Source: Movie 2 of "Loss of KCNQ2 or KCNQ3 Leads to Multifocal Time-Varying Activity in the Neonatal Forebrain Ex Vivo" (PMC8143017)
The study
The authors use wide-field calcium imaging of acute horizontal brain slices from P4-P7 mice to test what these channels do in forebrain networks, comparing control mice with mice lacking Kcnq2 in forebrain excitatory neurons (Pyr:Kcnq2) or lacking Kcnq3.

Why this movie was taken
It is the Pyr:Kcnq2 example, bathed in 8 mM extracellular potassium to make the tissue more excitable; a control slice is in another movie. Emx1-Cre deletes Kcnq2 and switches on the calcium sensor GCaMP5g in forebrain excitatory neurons (grey level; brighter when calcium rises). Single panel with no printed labels, clock or scale bar. Recordings were made at 20 frames/s for 5 min, about 6 µm per pixel at 500 × 500; this file is 500 × 512, so its scale is not certain. Playback is 5× real time; many frames are repeats. Field potentials were recorded from hippocampal CA3 during imaging; the dark comb-like object is probably the electrode, but this is not stated.

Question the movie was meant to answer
Does calcium change in the slice during the recording, and if so where, when, and how does any change develop over space and time?

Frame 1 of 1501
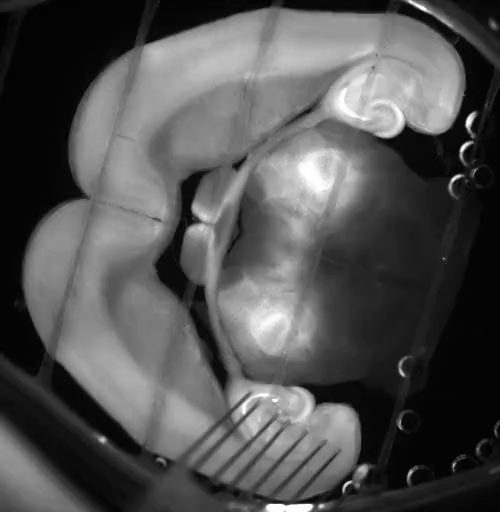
This neonatal forebrain slice keeps both hemispheres: neocortex forms the outer mantle around the darker striatum, and a coiled hippocampus sits at each caudal end, continuous with retrohippocampal cortex. The paired lobes near the midline are probably septum, joined to the hippocampi by fimbria-fornix, with thalamus behind. Emx1-Cre restricts GCaMP5g largely to cortical and hippocampal excitatory neurons, so the mantle and hippocampal layers glow. The dimmer striatal signal, and perhaps the bright thalamic patches, probably come from labelled cortical axons, though autofluorescence could contribute.

In these neurons, spikes and synaptic drive let calcium in, and recurrent excitation can recruit neighbours into synchronous network events. KCNQ2 normally contributes to the M-current, a slow potassium current that opens near threshold and curbs repetitive firing. Here that subunit is missing from the excitatory cells, and 8 mM potassium depolarizes them further, testing whether the remaining brakes can contain network activity.

For now, the cortex is fairly evenly lit on both sides, with no sharply bounded bright region suggesting a calcium wave. The brighter hippocampal bands follow its cell and fibre layers, so they may reflect dense expression rather than activity. One frame gives only a starting level; it cannot show whether the network is silent.

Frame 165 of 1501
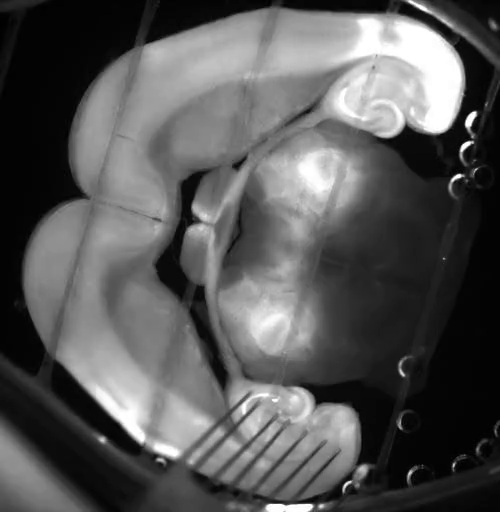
The network has lost local containment: excitatory neurons in the caudal cortex have entered a large, sustained calcium rise that recruits neighbouring tissue. In the hemisphere without the electrode, faint patches in retrohippocampal cortex intensify from about 5 s, then expand and merge along the cortical sheet. A separate narrow focus in neocortex beside the hippocampus builds in pulses, peaking near 8, 18, 25 and 30 s, until it nearly joins them. At about 29 s the opposite cortex brightens near its pial edge, with no visible bridge through frontal cortex, so this is multifocal rather than one travelling front.

Two speeds appear. The superficial burst crosses more than one cortical thickness in 2-3 s, whereas the retrohippocampal edge takes roughly 5 s caudally, and over 30 s rostrally, to cover one thickness. Without KCNQ2, depolarized cells probably fire longer and reach neighbours by synapses or by released potassium. In a companion recording, apparently of this same slice with AMPA, NMDA and GABA-A receptors blocked, slow fronts still form, so the creep need not depend on fast synapses or on failing inhibition. The dentate coils and frontal cortex remain unrecruited; the outer hippocampus beside the first focus is only starting to brighten.

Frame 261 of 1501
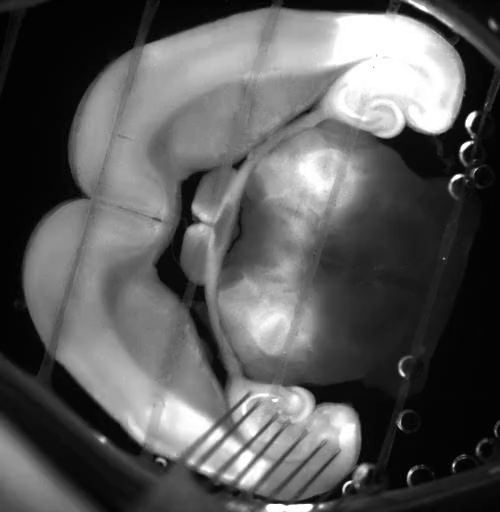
The runaway activity has now entered the hippocampus of the hemisphere without the electrode, in steps rather than smoothly. Its outer fields, probably subiculum and CA1, jump at about 37 and 44 s in time with bursts in the adjoining retrohippocampal cortex, then saturate. The dentate coil inside them brightens only slightly, so the wave has not yet passed beyond them. The shared timing favours drive by retrohippocampal axons, though potassium spreading through adjacent tissue could contribute. The outer rim of that retrohippocampal cortex is already clearing calcium by about 45-50 s. The neocortical front fills its remaining gap, then creeps rostrally by about a third of a cortical thickness, keeping a sharp edge across the cortical depth.

The opposite cortex behaves differently. Its superficial band flashes repeatedly, near 30, 34, 41 and 47 s, and its rostral part fades within roughly 10 s, so activity there can still terminate without KCNQ2; inhibition or other potassium currents are plausible brakes. A second rise then builds across the full cortical depth beside the hippocampus, with new patches near the electrode and at the caudal pole. That hippocampus remains largely unrecruited, so cortical activation does not immediately capture it.

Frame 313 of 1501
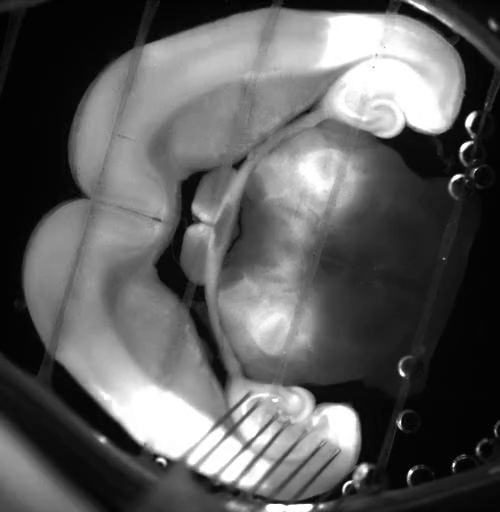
The two hemispheres are now in different phases: the electrode-side neocortex is being fully recruited while part of the cortex on the other side begins to recover. Over about 10 s, excitatory neurons beside the electrode drive the patch to near saturation through most of the cortical depth. Its remaining gaps fill, and its rostral edge advances by about half a cortical thickness, with the superficial cells there still pulsing every 4-6 s. The patch at that hemisphere's caudal pole also strengthens, yet its hippocampus stays largely unrecruited.

Opposite, the outer cortex at the caudal bend, among the earliest areas recruited, goes on fading. Neocortex just rostral and the outer hippocampal fields stay near saturation, and the neocortical front creeps on by only about a tenth of a cortical thickness. Calcium is therefore being cleared locally while neighbours remain active, so the sustained rise is reversible and does not end everywhere at once. Calcium-activated potassium currents, sodium-pump activity or synaptic depression may end firing there, but calcium alone cannot distinguish these.

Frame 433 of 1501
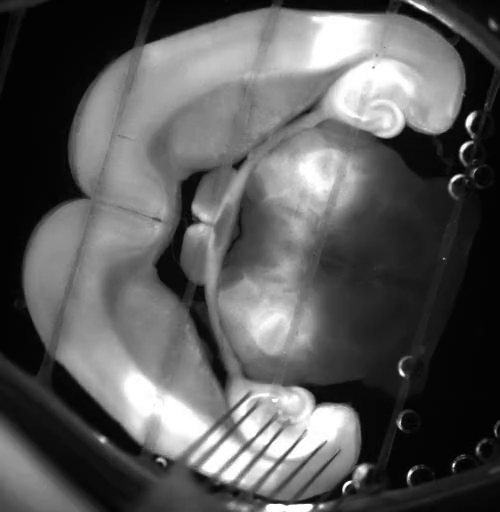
Recovery now outpaces recruitment, turning the sustained activation of the hemisphere without the electrode into a narrowing, migrating band. Over about 24 s, its neocortical neurons become active roughly a fifth of a cortical thickness farther rostrally, while those near the pia at the caudal edge clear calcium over nearly a whole thickness. The band also pulses: superficial cells at its edges brighten and dim every 6-8 s, so the core's saturation hides repeated bursts, which argues against a single silent depolarization block. Retrohippocampal cortex and the subicular end of the hippocampus dim, but probable CA1 stays saturated. Near the end the inner hippocampus, probably the dentate hilus, starts to brighten. Slow potassium or metabolic changes fit the front's pace better than axonal conduction alone.

On the electrode side, superficial neocortex rostral to the main patch flashes every 3-4 s before fading, consistent with bursts that fail to hold new territory. The deeper core stays high. Retrohippocampal recruitment spreads toward the hippocampus while the outermost caudal pole clears. Part of the adjacent hippocampus brightens modestly, perhaps from that cortical input, but full recruitment is not evident.

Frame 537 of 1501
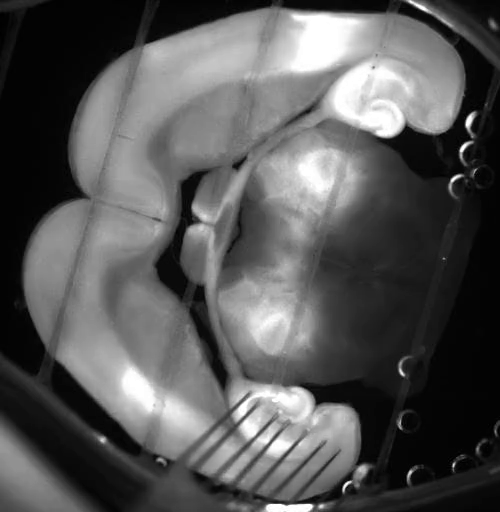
Activity on the electrode side is now ending, and it falters in bursts. Over about 21 s, retrohippocampal cortex drops from near saturation to a patchy moderate level, and neocortex beside the electrode loses much of its calcium signal. Rebounds at intervals of roughly 5-10 s lift most of that neocortex before it fades again, leaving its rostral part brightest. Bursts separated by pauses resemble the clonic phase of seizures elsewhere; after-burst potassium currents, synaptic depression or pump hyperpolarization could provide the pauses despite KCNQ2 loss.

Opposite, the neocortical band migrates at nearly constant width, about a quarter of a cortical thickness, and it bursts too: cells at its edges brighten and dim together about every 6.6 s. These pulses are not in step with those across the midline, favouring local control over one shared pacemaker or stop signal.

The hippocampus opposite the electrode is being recruited inward. As its outer fields clear calcium, the inner part, probably dentate hilus and then granule-cell coil, climbs sharply, the hilus saturating by about 100 s. The electrode-side inner hippocampus also keeps brightening slowly as cortex falls, weakening the case that it simply follows cortical input.

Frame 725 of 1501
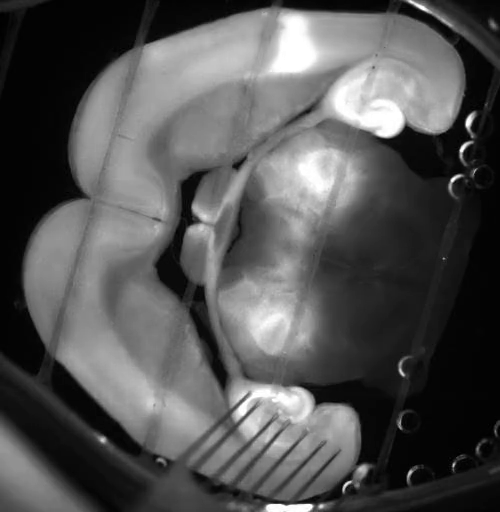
Recovery again overtakes recruitment, so the neocortical discharge is shrinking as it pulses. In the hemisphere without the electrode, neurons at the band's caudal edge clear calcium over most of a cortical thickness near the pia and less in deep layers, while the rostral edge gains only about a quarter to a third of a thickness over 38 s. The band narrows to about half its width. Its core stays near saturation, but through its depth the edge cells brighten and dim together every 6-7 s, widening the active strip with each burst and letting it shrink between. The march is thus carried by repeated bursts, not a smooth wave. Pump activity or residual potassium currents may restore cells behind.

Electrode-side neocortex fades mostly within 20-25 s, ending with its rostral remnant and without an obvious further rebound. Retrohippocampal cortex also dims.

Hippocampal activity is not simply ending. Opposite the electrode, the dentate coil completes its rise by about 115 s and holds a plateau while the outer fields clear. In the electrode-side coil a weaker rise peaks near 115 s and then begins to decline. Local excitability may sustain these neurons as cortical drive falls.

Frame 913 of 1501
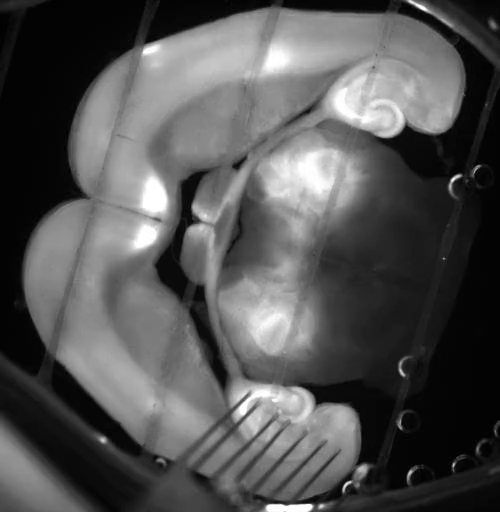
Network activity is breaking out in cortex far from the original band. Medial frontal cortex, probably cingulate, becomes active beside the midline in the hemisphere without the electrode, growing to near saturation over about 13 s. Its mirror-image partner follows by roughly 4-6 s, across a darker midline gap. Callosal conduction takes milliseconds, so the lag suggests slow local build-up or independent ignition in the high potassium. In the companion recording under fast-synaptic block, paired cingulate foci also form, with no obvious thalamic rise, so neither callosal nor thalamic synapses are required. A small subpial focus also appears in lateral frontal cortex, so fading tissue elsewhere has not made the whole network refractory.

Rostral thalamus on the same side brightens first, from about 156 s, peaks near 168 s and is already fading as the cingulate focus saturates. Emx1-Cre should largely spare thalamic neurons, so this probably reports calcium in labelled forebrain axons; whether it drives the focus is unclear.

Meanwhile the old neocortical band gives its last strong superficial pulses by about 160 s, loses its superficial part and contracts to a small, deeper remnant. The dentate coil opposite the electrode clears calcium from about 160 s, while probable CA3 declines more slowly.

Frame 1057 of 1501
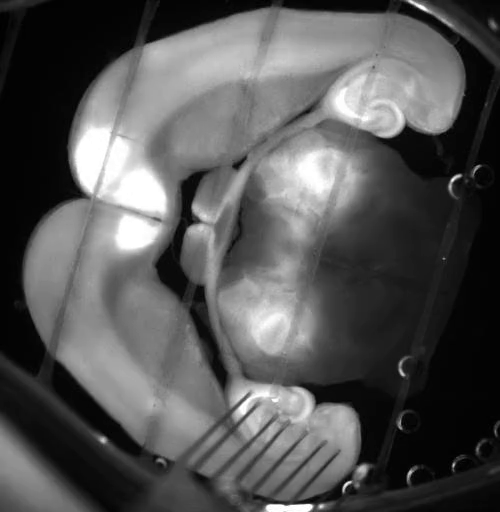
Excitatory neurons in frontal cortex are building a second sustained discharge while the older neocortical one ends. The paired cingulate foci push rostrally on both sides of the midline, by about half a cortical thickness opposite the electrode and a third on the electrode side over the interval. The electrode-side pace matches the earlier band and the other side is roughly twice as fast, so a similar slow process, perhaps potassium build-up, probably carries all of them. Cells at the electrode-side edge also pulse, every 3-4 s, so bursts underlie this creep too.

A separate focus ignites at the frontal pole opposite the electrode within 5-10 s, across cortex that is still dim. It grows gradually, then roughly doubles in area in the last 5 s, saturates and nearly meets the cingulate focus. Its mirror site stays quiet, so any callosal drive is not enough to recruit it.

The small subpial focus fades within 5 s, and the old band's remnant is gone by about 20 s. Thalamic signal declines while the frontal foci grow, so strong thalamic activity is not needed to sustain them. The hippocampi change little.

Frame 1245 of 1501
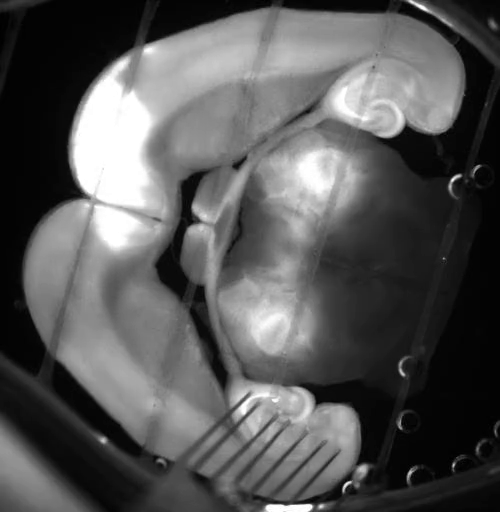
Neighbouring discharges have fused into one large frontal event. Opposite the electrode, excitatory neurons in the remaining gap between the cingulate and frontal-pole foci are recruited within about 6 s. The merged activity then spreads around the frontal pole into lateral cortex at two speeds. Below the surface the edge creeps steadily. Beneath the pia, bursts sweep ahead by about a cortical thickness in 5-6 s, partly recede, and return near 231, 240 and 249 s, each time reaching similar or farther cortex. Superficial horizontal connections may carry these bursts, with local potassium build-up setting the slower creep. Behind the edge, subpial cells around the frontal pole flicker about every 4 s, so the apparently sustained event is a train of bursts. A small subpial patch lights just ahead late on, so recruitment can still skip forward.

On the electrode side, the cingulate patch advances about half a cortical thickness toward the rostral midline, and its frontal pole stays nearly quiet. Caudal cingulate neurons dim on both sides, most clearly there, so recovery again trails recruitment.

The former neocortical band does not reignite, consistent with lasting refractoriness, although distance could also explain it. Electrode-side retrohippocampal cortex holds a weak rise, so recovered caudal tissue can still respond. The hippocampi and thalamus change little.

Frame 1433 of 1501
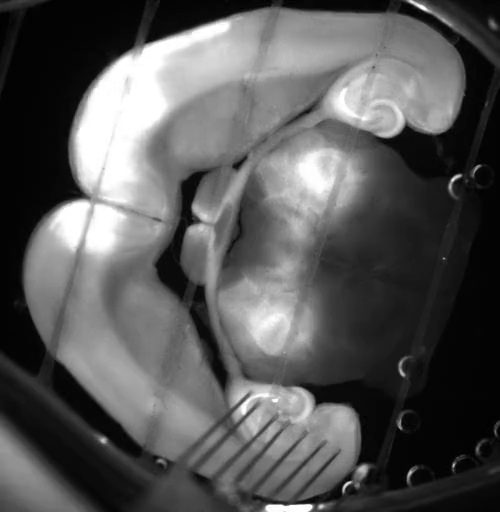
The frontal discharge keeps migrating by two modes: slow creep, and fast superficial bursts that finally break out. Opposite the electrode, excitatory neurons at the lateral front extend recruitment by only about a fifth of a cortical thickness in 25 s, while a subpial patch just ahead flashes and dies near 250 and 259 s. From about 268 s a further flash spreads along the pia, and by about 281 s a superficial strip links it to the main event, reaching about one and a half cortical thicknesses past the earlier front. The full-depth edge follows by a quarter to a half. Horizontal superficial connections may drive these jumps, with deeper cells needing slower build-up; the repeated failures suggest that one burst is not enough to hold new territory.

On the electrode side, activity turns from the midline into the previously quiet frontal pole, about half a cortical thickness over 38 s. Medial and caudal cingulate neurons clear calcium behind it on both sides, so each event is again a travelling band. The hemispheres recruit similar territory on different schedules, favouring local propagation over tight callosal coupling.

Far caudally, retrohippocampal cortex opposite the electrode rises weakly for about 20 s and recovers, so that early-recruited tissue is not wholly refractory. The hippocampi show no renewed recruitment.

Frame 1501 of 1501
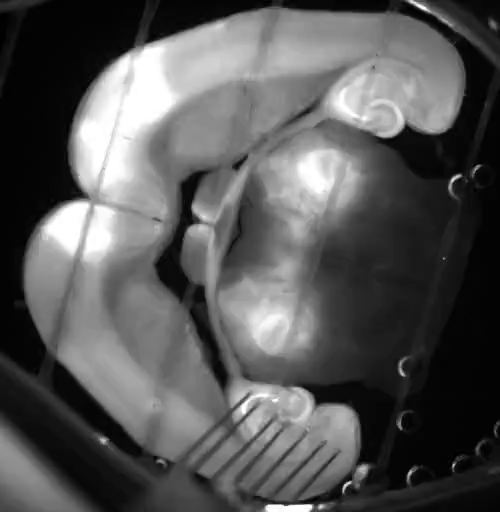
The frontal discharge opposite the electrode is breaking into bursts near the pia while deeper neurons remain active. The superficial strip recruited in the last breakout holds, with a brief dip, for about 5 s, fades over the next few seconds, rebounds within about 2 s, then fades again. Superficial cortex behind it, around the frontal pole, also dims and rebounds every 4-5 s, but neighbouring sites peak 1-2 s apart. Bursts therefore probably travel along the superficial sheet rather than engaging it all at once, with pauses perhaps set by synaptic depression or slow potassium currents other than KCNQ2. This supports the idea that superficial jumps often fail to hold. The deeper lateral core stays near saturation, and its front advances only slightly.

Neurons nearest the midline clear calcium further, while the electrode-side patch fills in and creeps toward its frontal pole. The hippocampi and thalamus change little.

Both frontal events outlast the recording, so their termination is not seen. Nor can this slice alone separate the effect of KCNQ2 loss from that of high potassium.

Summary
KCNQ2 channels normally help restrain repetitive firing. Without them, and depolarized by 8 mM potassium, excitatory neurons in this slice produced long, self-propagating calcium rises. By about 33 s, caudal cortical foci had nearly merged opposite the electrode and the other cortex was bursting near its pia. Outer hippocampal fields opposite the electrode joined in steps at 37 and 44 s, and electrode-side neocortex neared saturation by 62 s. Recovery then followed recruitment, leaving a neocortical band that migrated rostrally until about 200 s while pulsing every 6-7 s for much of that time. Electrode-side cortex ended in rebounding bursts. The inner hippocampus opposite the electrode lit between about 81 and 115 s; its partner rose more weakly. Paired cingulate foci were active by about 182 s, and frontal activity fused, spread and kept bursting to 300 s.

In a companion recording, apparently of this same slice under PTX, APV and NBQX, cingulate foci, retrohippocampal cortex and dentate gyrus still light, and the fronts creep at a similar pace over less tissue. Fast synapses therefore probably extend and synchronize the events but are not needed to start or move them; potassium build-up or other non-synaptic coupling remains possible.

At the quoted 6 µm per pixel, the cortex would be only about 0.36 mm thick and this two-hemisphere slice about 3 mm wide, implausibly small, so distances are given in cortical thicknesses.

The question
The movie clearly answers whether, where and when calcium changes. The evenly lit cortex of frame 1 gives way to multifocal caudal recruitment by frame 165, bilateral neocortical and one-sided outer hippocampal activity by frame 313, inner hippocampal recruitment by frame 537, a narrow band by frame 725, and frontal events in frames 913-1501. Fronts creep, burst ahead superficially, and recover from behind. Hemispheres recruit similar regions on different schedules. In the control recording at the same potassium, strong rises (over 25%) reach under 2% of tissue, mainly hippocampus and adjoining cortex, typically for a few seconds; here they reach about 40%, typically for about a minute. That contrast fits a restraining role for KCNQ2, but it is one slice each. Mechanism is answered only partly: saturation hides rhythm in bright cores, calcium does not reveal membrane potential, and the frontal events outlast recording.

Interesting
1. The slow band and frontal events are trains of bursts: the neocortical band pulses every 6-7 s through its depth (frames 433-790), and superficial frontal bursts sweep ahead and recede before territory is held (frames 1090-1501). Horizontal connections may carry each burst while slower build-up decides what holds. The pattern is clear; the cause is uncertain. Laminar cuts or layer-specific recording with potassium electrodes could test it.

2. Hippocampal recruitment moves inward opposite the electrode: probable CA1 and subiculum first (frames 185-225), probable dentate hilus and granule cells 40-70 s later (frames 405-575), as cortex fades. The dentate also lights under synaptic block, so local excitability may suffice. I am fairly sure of the timing, less of cell identity. Severing entorhinal input and recording CA3 and dentate separately would test this.

3. Cingulate foci appear at mirror sites about 4-6 s apart (by frame 913), preceded by thalamic brightening; labelled axons probably give that thalamic signal. Because paired foci also form under synaptic block without a visible thalamic rise, both sites are probably intrinsically excitable, and callosal or thalamic drive may only bias timing. Midline cuts, thalamic silencing and repeated recordings could separate these.

